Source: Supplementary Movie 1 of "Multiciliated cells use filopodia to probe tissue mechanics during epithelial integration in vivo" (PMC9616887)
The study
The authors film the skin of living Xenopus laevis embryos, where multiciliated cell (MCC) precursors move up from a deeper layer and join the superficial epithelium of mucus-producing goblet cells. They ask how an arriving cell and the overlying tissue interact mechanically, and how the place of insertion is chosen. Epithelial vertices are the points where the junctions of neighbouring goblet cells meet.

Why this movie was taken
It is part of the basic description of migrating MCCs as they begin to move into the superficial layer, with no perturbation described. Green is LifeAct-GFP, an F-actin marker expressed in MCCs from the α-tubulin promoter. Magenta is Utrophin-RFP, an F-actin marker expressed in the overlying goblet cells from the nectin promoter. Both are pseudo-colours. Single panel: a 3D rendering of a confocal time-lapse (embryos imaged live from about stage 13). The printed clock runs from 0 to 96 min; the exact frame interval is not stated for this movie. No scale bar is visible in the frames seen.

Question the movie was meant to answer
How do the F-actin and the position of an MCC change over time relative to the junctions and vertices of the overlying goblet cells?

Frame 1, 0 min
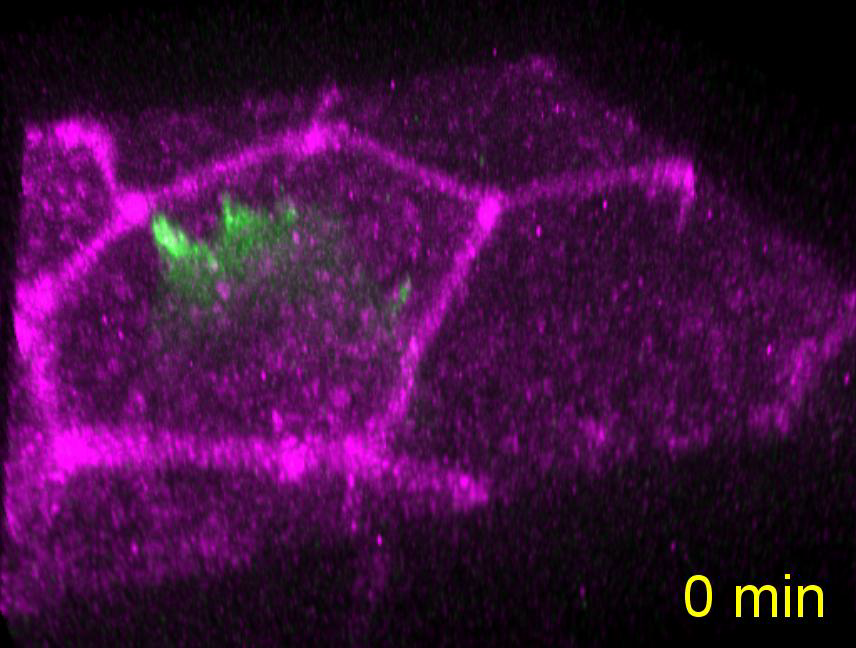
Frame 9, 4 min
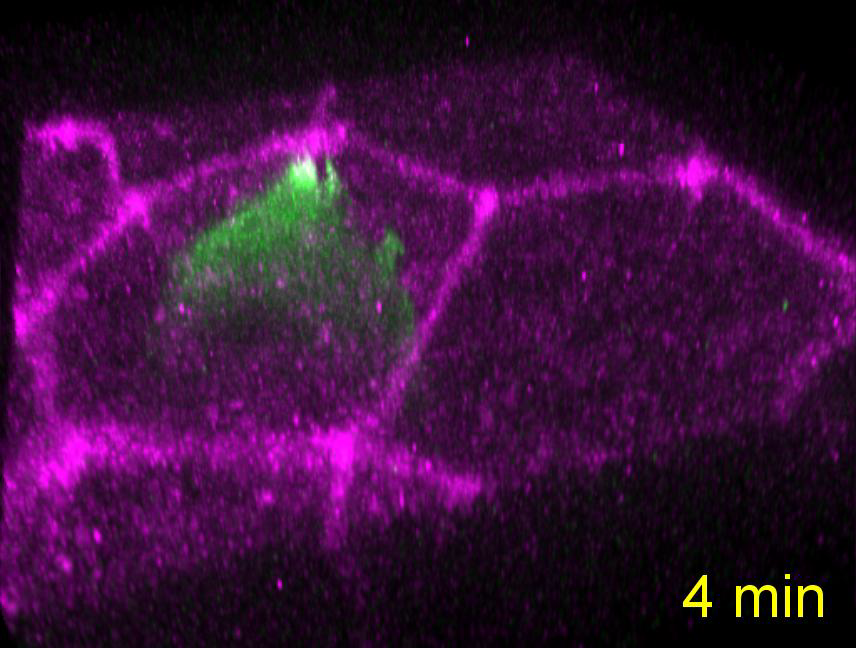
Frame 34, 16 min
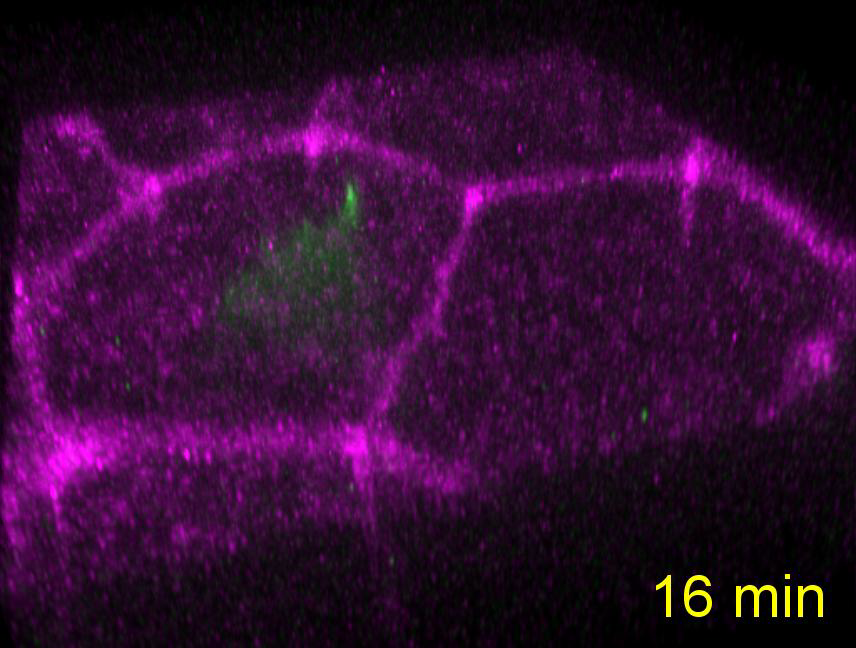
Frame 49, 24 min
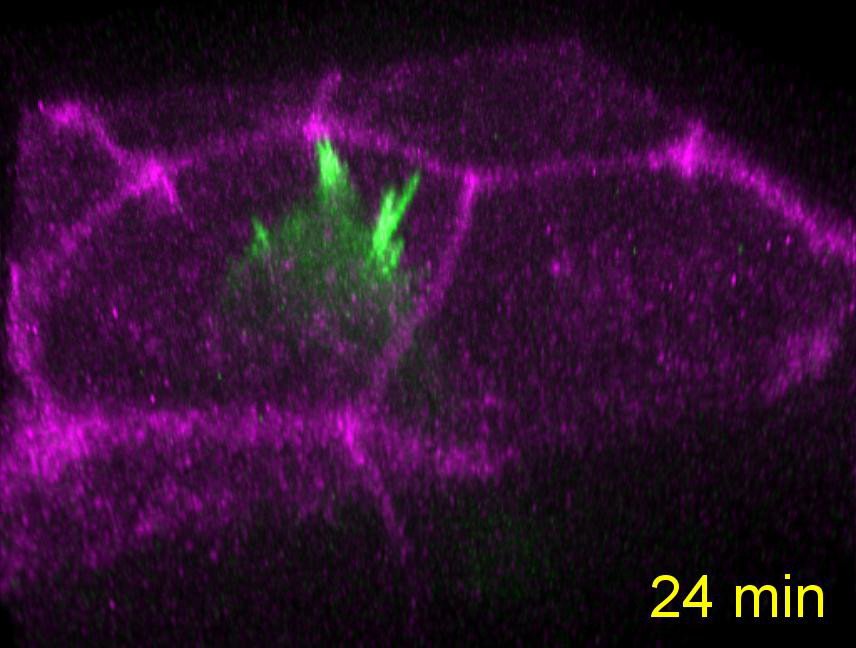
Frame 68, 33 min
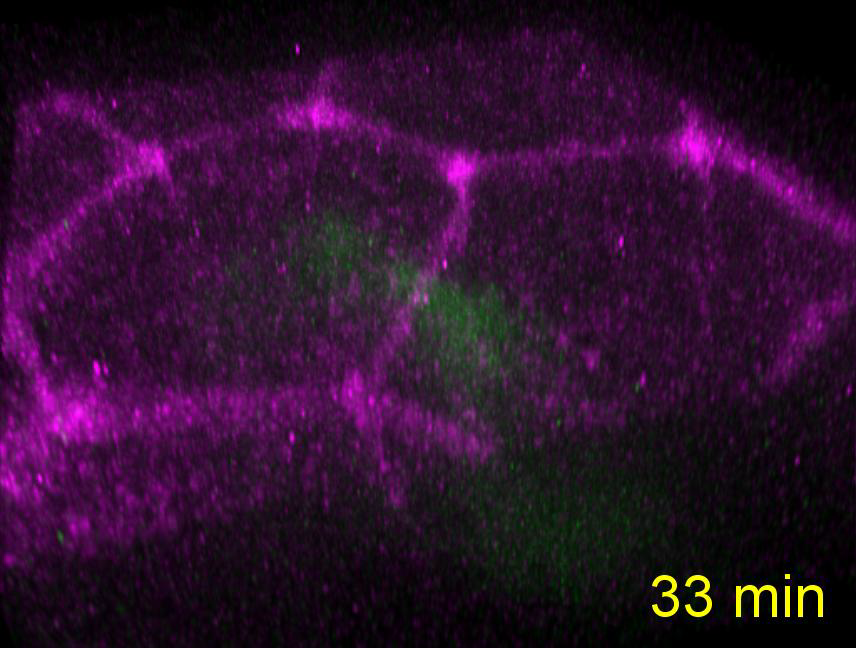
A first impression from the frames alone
Goblet actin spurs may appear at vertices shortly after an MCC probe, like a footprint. Seen: at 0 to 4 min the first vertex has no clear Utrophin-RFP spur below it. By 5 min, just after the MCC protrusion there had gone, a short spur leaves the vertex obliquely, roughly along the line of the lost protrusion, and it stays visible for about an hour. The side junction's vertex gains a strand at about 30 min, some 6 min after MCC spikes pointed toward it. Inference: contact may leave a lasting goblet actin trace or deform the lateral edge, marking the vertex for later visits. The counter-evidence is that the next vertex along has a strand by 5 to 8 min with no MCC actin beside it, and a slow tilt of the tissue could expose lateral edges.

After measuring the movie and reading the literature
Spurs under cell corners: no footprint shown
In this one movie, short actin strands hang below corners of frog skin cells whether or not a migrating cell has visited them (both unvisited corners scored had one from the first frames), so they are probably the normal vertical corner edges, and no lasting mark of a visit is shown.

What could not be tested: there is one goblet-actin movie, with one migrating cell and five corners; no untilted stack; and no movie with both goblet actin and LSR. Only one corner, V1, can be followed cleanly after a visit.

Goblet cells meet at corners, and each corner continues down the cells' sides as a vertical edge. The first reader saw short goblet-actin spurs below corners in this tilted rendering and proposed that a visiting multiciliated cell leaves them behind.

The spurs are real. V1 and V4 exceed the 95th percentile of six non-corner junction points in most frames, also with a stricter index that subtracts the brighter flank.

Their timing and placement do not support a footprint. Both unvisited corners scored (2 of 2, V4 and V5) have a spur in frames 1-8; V4's nearest visitor is about 280 px away. At V1 the spur is visible by about 2 min, during contact rather than after it. Of two early-visited corners, V1 keeps a spur, while V2, with the longer contact, drops near control level for half an hour and regains one when the cell is far away. At V3, the apparent strand at 30 min is the side junction's upper end swinging down, beginning before or with the spikes; a separate strand resolves near 45 min.

Evidence the other way: V1 does strengthen after contact (0.47 to 1.01) before halving, a bigger step than V4 ever makes, though V5 makes an equal one unvisited; and it later recovers to 0.6-0.7. The paper's untilted sections agree, with a stub at 0 min and a strand at 7 min. Tilt cannot explain this (2% foreshortening by 24 min).

The same sections (Fig. 1d) show strands under other corners, and Supp Fig. 6e shows them in a second cell. The corner protein LSR forms basolateral strings, already standing before the migrating cell appears in Supp Movies 3 and 13. That the actin spur and the LSR string are one edge is my inference. The authors show that pulled corners elongate and, on average over nine pulls, recoil within 1-3 min (Supp Fig. 2c).

Verdict: real, ordinary structure, visible in the paper's own figures; a lasting footprint is not supported. A brief strengthening after contact remains possible at one corner, cause untested. The decisive test is strand length in raw stacks at many visited and unvisited corners, aligned to filopodium departure.

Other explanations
1. Lasting actin footprint. For: V1 rise, spur still visible to the end. Against: V2 loses it (1 of 2 visited vertices); V4 and V5 have spurs unvisited; V1 onset is during contact and the index halves; mean LSR vertex length in the paper falls back within about 1-3 min of the pull peak (Supp Fig. 2c, n=9). About 0.05.
2. Transient pulling added to a pre-existing edge. For: V1 and V2 rise around contact; the paper measures elongation then recoil. Against: V1 peaks 2-6 min after green left; V5 makes an equal step unvisited; V2 overlaps bleed-through. About 0.35 that it contributes at V1 (not exclusive with the best explanation).
3. Tilt exposing lateral edges. Only 2% foreshortening by f49, 17% at the end; may help the spurs after f80. About 0.1 as main cause in the claimed window.
4. Bleed-through. Part of V2 at f5-14; excluded at V4 and at V1 after f9; V1 at f1-8 lies close to green and is less safe.
5. V3 strand made by the 22-24 min spikes. Swing starts at f36-49 and no actin came within 56 px. About 0.1.

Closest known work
PMC9616887 (source, opened): same cell and same strands visible; pulling elongates vertices and they recoil. It measures LSR length, not Utrophin, and I found no footprint claim. PMC12274442 (opened, passages only): MCCs probe, remodel and anchor at high-order vertices; nothing on goblet strands or post-contact traces in the passages read. PMC6894751 and PMC6037471 (abstracts only, not opened): Drosophila vertex adhesion and vertex sliding, no probing cell. Six searches found no actin footprint report. What is left as new: at most a minutes-long Utrophin strengthening at one vertex.

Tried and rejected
A polar measure without flank subtraction was confounded by neighbouring junctions and replaced. V4's high early index might have come from the dark volume edge; a brighter-flank index gave 0.93, so that was rejected. V3 could not be scored early; ridge angle was followed instead. V5 tracking is uncertain late. One control point (C12_0.5, f9-12) crossed threshold, so the index has false positives. LSR string lengths in Supp Movie 3 were too fragmented to compare visited with unvisited vertices, and its central string already has faint green at its base in frame 1, so only the other strings count as pre-contact there.

